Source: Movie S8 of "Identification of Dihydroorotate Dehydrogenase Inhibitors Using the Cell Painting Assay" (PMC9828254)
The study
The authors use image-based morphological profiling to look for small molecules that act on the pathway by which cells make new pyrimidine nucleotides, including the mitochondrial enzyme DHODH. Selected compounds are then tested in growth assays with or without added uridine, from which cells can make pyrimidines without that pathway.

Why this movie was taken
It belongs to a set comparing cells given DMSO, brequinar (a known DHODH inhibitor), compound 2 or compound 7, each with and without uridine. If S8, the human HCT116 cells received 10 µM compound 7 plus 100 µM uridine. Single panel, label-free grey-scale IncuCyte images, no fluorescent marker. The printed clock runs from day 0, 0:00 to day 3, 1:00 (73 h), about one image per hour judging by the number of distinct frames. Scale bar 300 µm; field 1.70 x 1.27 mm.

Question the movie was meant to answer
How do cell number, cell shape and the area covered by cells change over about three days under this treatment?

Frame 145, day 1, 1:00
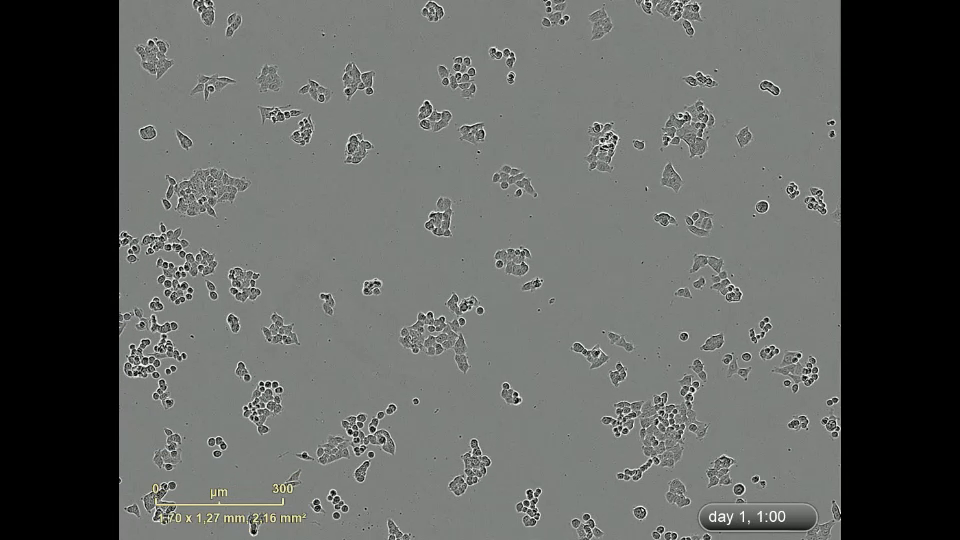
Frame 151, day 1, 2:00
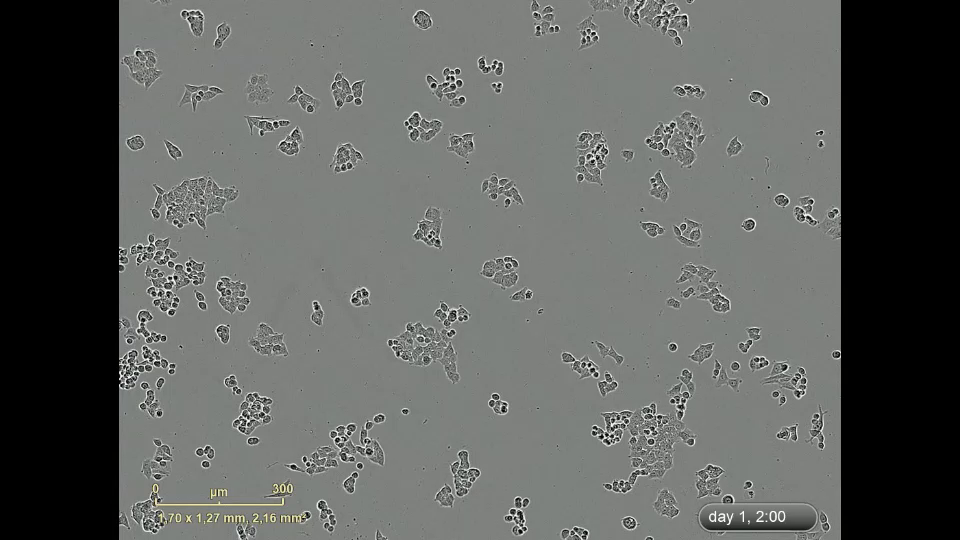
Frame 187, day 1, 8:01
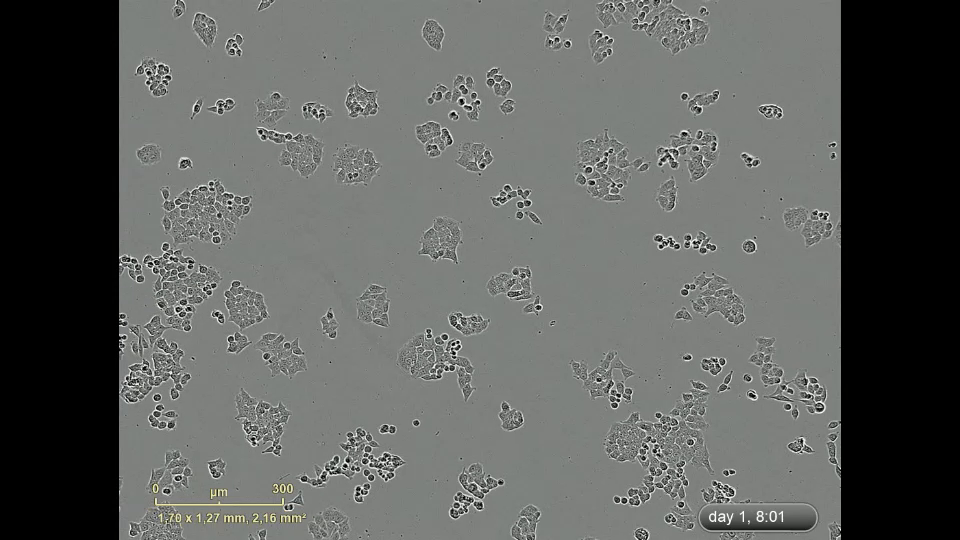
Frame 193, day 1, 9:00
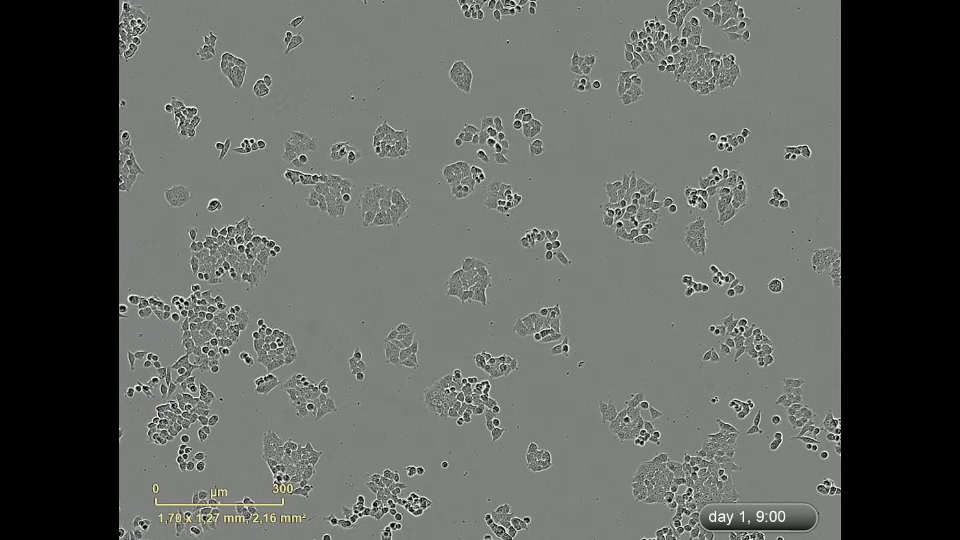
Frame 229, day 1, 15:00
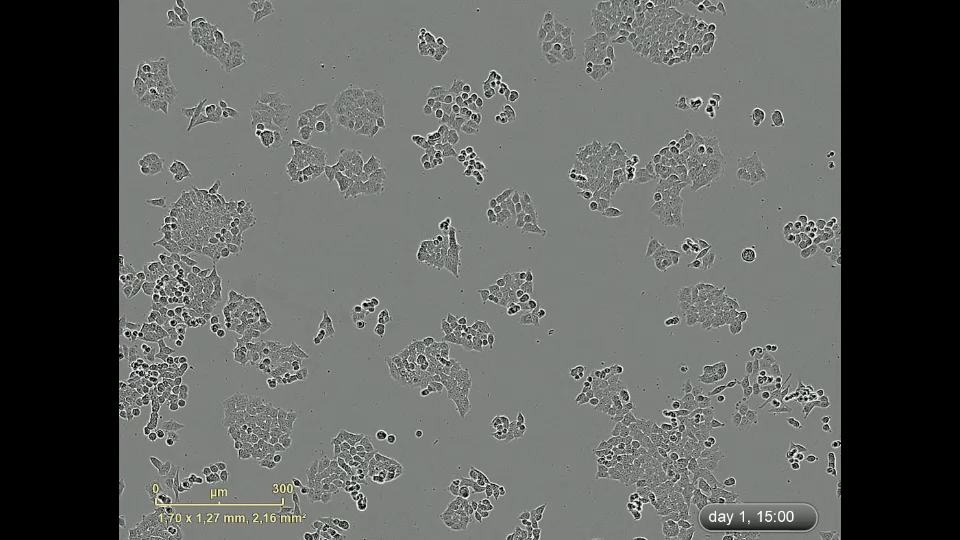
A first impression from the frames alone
Each island rounds in repeated discrete bursts about half a day apart, with its own phase. Seen: the smooth-edged island is a rosette of round cells at about 21-26 h and flat by 29-33 h. It is full of round cells again at about 35-38 h and flat by 40-41 h, and the merged pair of islands gains many round cells again at about 47-52 h. The sheet below is round at about 25-29 h, flat at about 37-39 h, round at about 40-45 h and flat by 47 h. Cell number is visibly higher after each burst. By eye on sparse panels, bursts within one island are roughly 13-16 h apart, and the two regions are out of phase. Inference: clonally related cells stay loosely synchronous for two or three generations, so an island's rhythm could read out cell-cycle length without labels. That could show a pyrimidine block as a longer interval before area stalls. The notes describe clustered rounding but not a recurring interval. An interval this short next to the commonly quoted near-daily doubling also deserves explanation: subsets of cells may divide in alternating bursts, or some rounding may not be mitosis.

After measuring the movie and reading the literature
Cancer-cell islands divide in local 14-hour waves
In four of four growing colon-cancer cultures, patches of cells bunch up and divide about every 14 hours with only weak timing shared across the field, and this rhythm was absent in two of two cultures whose growth stalled.

No cells were tracked from birth to division, so the cause below is inferred; the rhythm itself is measured.

The first reader saw islands of HCT116 cells alternate between flat sheets and clusters of round cells about every half day, each on its own schedule. The recurrence is real; the separate schedules are only partly so. The movie has 73 hourly images with large stage jumps, so I registered them first. The left named island rounds at about 19-26 h and 33-39 h and is flat between. Its right neighbour rounds at about 21-28 h, weakly at 36-38 h, and then divides in a scattered way.

To avoid choosing islands, I tested all small patches that stayed covered by cells. In the main movie the refractile fraction correlates with itself at -0.49 after 7 h and +0.33 after 14 h, above an autocorrelated-noise null; about 25 of 30 patches have a best period of 12-16.5 h. A separate detector of small dark round cells shows the same recurrence. The rhythm appears in 4 of 4 growing movies and 0 of 2 stalled ones, whose stage jumps fall at the same hours as in the main movie. That argues against imaging or focus.

Close views show division-like pairs in the five rounding islands examined. Cell number was followed over bursts in one island: about 6 to 11, then about 13 to over 20. The interval is best read as the cell cycle, since HCT116 cells are published to divide about every 16 h with strongly correlated sisters.

Several results go the other way. Following whole islands automatically gave no rhythm in the main movie (0.03, 12 islands) or in the two islands of the denser movie. Neighbouring patches share phase significantly in only 1 of 3 movies, and 2 of 3 have a weak common phase across the field, so some shared synchrony, perhaps from plating, may contribute. Island area doubles in 15-18 h, somewhat slower than 14 h. Whole islands contract around division, and one object rounded without dividing. Clonal origin is untested.

The parts of the paper I read give confluence curves and still images only. I judge this an unreported, label-free display of known kinship synchrony in these six fields. A longer interval, near 20 h, in the two stalled movies during the first 36 h is a lead without a null test.

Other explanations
1. Shared external rhythm (focus, temperature, stage, imaging, or synchrony set at plating): about 8%. For: field-wide phase bias in 2 of 3 movies and a 14-h component in the field mean (0.60, 0.30 and 0.35 in main, other2 and other8). Against: peak survives field-mean subtraction; phases uniform in other2; two arrested movies with stage jumps at the same hours show no peak. Weak synchrony from plating may add to kinship.
2. Alternating subsets, 14 h being half of a ~28 h cycle: about 5%. Against: near doubling per burst, but in one island only. Periods above 24.5 h were not scanned and a 48-h window resolves them poorly.
3. Non-mitotic pulsing of islands as main cause: about 6%. For: island area falls at bursts (787 to 653 px in other2 island 3, h31-34; 637 to 455 px in main island 15, h21-25). Against: division pairs and cell gain accompany it. It is a real part of the signal.
4. Detrending or noise artefact: about 1%. The same analysis finds no peak in two arrested movies, and the AR(1) null excludes it in the three growing movies tested.

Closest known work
PMC6299096 (opened, passages read): HCT116 lineage tracking; average division time about 16 h, sister correlation 0.73, cousin 0.34, mother-daughter about 0. Same cell line and expected cause; it uses fluorescent single-cell tracking. What is left as new: the recurrence read from label-free patch texture, and its absence in two stalled cultures.
Seen as abstracts only, not opened: PMC7018508, cycle durations correlated up to second cousins in human cancer cells, which predicts loose synchrony in small clones; PMC9822260, interdivision-time correlation patterns; PMC6838936, label-free single-cell tracking (method). 
Six searches found no paper measuring the period from island rounding; the search covers titles and abstracts only.

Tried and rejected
The first blob counter missed most round cells on the check picture and showed no field rhythm; replaced. Automatic whole-island tracking lost islands at merges and included non-dividing objects: 14-h autocorrelation main 0.03 (12 islands), other2 0.26 (8), other8 -0.42 (2), other1 -0.31 (17), other3 -0.06 (15). This does not support the rhythm in main, so the claim rests on fixed patches and the event test. Main object 11 rounded into three lobes at h17, came back as one and stayed round to h43, apparently a failed division. Reading file numbers as movie numbers was rejected because s001 stalls like an inhibitor-treated culture.

